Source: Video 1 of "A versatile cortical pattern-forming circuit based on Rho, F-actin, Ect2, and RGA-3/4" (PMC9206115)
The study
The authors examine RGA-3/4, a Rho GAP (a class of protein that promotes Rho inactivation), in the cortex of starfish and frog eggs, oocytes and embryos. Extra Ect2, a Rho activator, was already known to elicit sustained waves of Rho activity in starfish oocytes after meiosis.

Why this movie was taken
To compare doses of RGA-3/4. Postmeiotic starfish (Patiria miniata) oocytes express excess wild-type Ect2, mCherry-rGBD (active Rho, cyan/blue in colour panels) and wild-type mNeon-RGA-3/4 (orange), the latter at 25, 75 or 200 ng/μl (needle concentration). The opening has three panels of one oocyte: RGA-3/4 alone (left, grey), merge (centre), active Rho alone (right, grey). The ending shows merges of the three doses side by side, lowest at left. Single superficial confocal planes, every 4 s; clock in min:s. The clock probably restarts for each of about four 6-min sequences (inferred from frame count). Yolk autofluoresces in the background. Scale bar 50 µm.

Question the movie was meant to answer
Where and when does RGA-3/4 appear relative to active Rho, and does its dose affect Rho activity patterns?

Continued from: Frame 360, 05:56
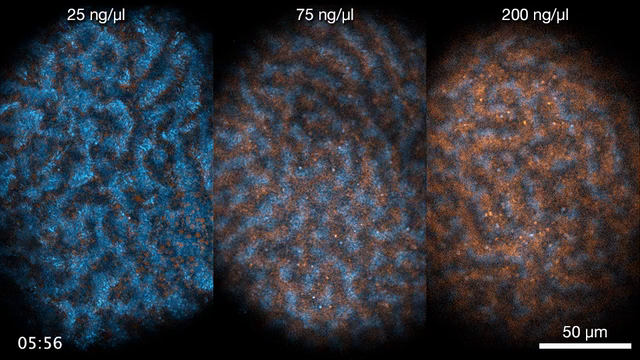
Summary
Ect2 loads Rho with GTP; in other work active Rho recruits more Ect2 and builds F-actin, which brings in RGA-3/4 to end the pulse (PMC12324453). Cortex that recovers can fire again, so Rho travels as waves. All three oocytes cycled Rho for about six minutes.

At 25 ng/μl (first sequence, 00:00–05:56) each spot fired about every 104 s, in uneven zones mostly 5–8 µm wide covering about 41% of the cortex. At 75 ng/μl (second) the cycle shortened to about 60 s, with zones near 6 µm wide covering 36%, and trains of fronts meeting on one flank. At 200 ng/μl (third) the cycle was about 55 s, with thin zones near 5 µm covering 29%; an arc advanced about 0.25 µm/s between 00:04 and 00:20, and connected arcs remained at 05:56. The fourth sequence replays the three together. The shared darkening near sequence ends is a fade-out.

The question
Where and when: answered. RGA-3/4 appears where Rho has just been active. It peaks after Rho by about 24 s at 25 ng/μl, 16 s at 75 and 12–16 s at 200, a quarter of a cycle each time, across the whole field. So it overlaps the falling side of each Rho band and the cortex behind it, rather than simply filling the gaps. At 200, for example, RGA-3/4 at 00:20 matches Rho at 00:04 and not Rho at 00:20.

Dose: Rho patterns differ. With more RGA-3/4, pulses are shorter, cycles quicker (mostly between 25 and 75), zones thinner and the active area smaller; each cycle repeats the last more faithfully at 75 and 200 than at 25. "Suppresses" here means brief, confined pulses, not silence: relative to quiet cortex, pulses at 200 were about as strong as at 75. With one oocyte per dose, no oocyte without added GAP, and unknown Ect2 levels and display scaling, causation is not proven by this movie. A companion movie with untagged RGA-3/4 agrees: cycles of about 96 s without it and 64 s at 22 ng/μl, and broken, low-contrast waves at 66.

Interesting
1. The cortex fires only where it has shed its GAP. At every dose, about a quarter of the cortex is low in both signals, and Rho rises there next; cortex equally low in Rho but rich in GAP stays quiet. Sure of the pattern. F-actin trails Rho too, so GAP may not be the cause alone. Test: recruit RGA-3/4 by light to recovered cortex and ask whether the next front stops.

2. At 200 ng/μl a bent front re-forms at one lower-central site every 52 s (02:28, 03:20, 04:12, 05:04, with a shifted arm at 05:56). Wave centres tend to keep their places for minutes at 75 and 200, less so at 25. These are probably spiral cores. Sure of the recurrence, less of the cause. Test: longer recordings, then local Rho activation to shift or reset one core.

3. At 75 ng/μl outward and inward trains meet and die along much the same line on the upper flank for six minutes. Coexisting regions with lasting wave directions have been modelled for these oocytes (PMC8484676). Local curvature, polarity or fixed cores could set the line. Sure of the collisions, unsure of the cause. Test: mark the animal pole, gently reshape oocytes and map wave direction.

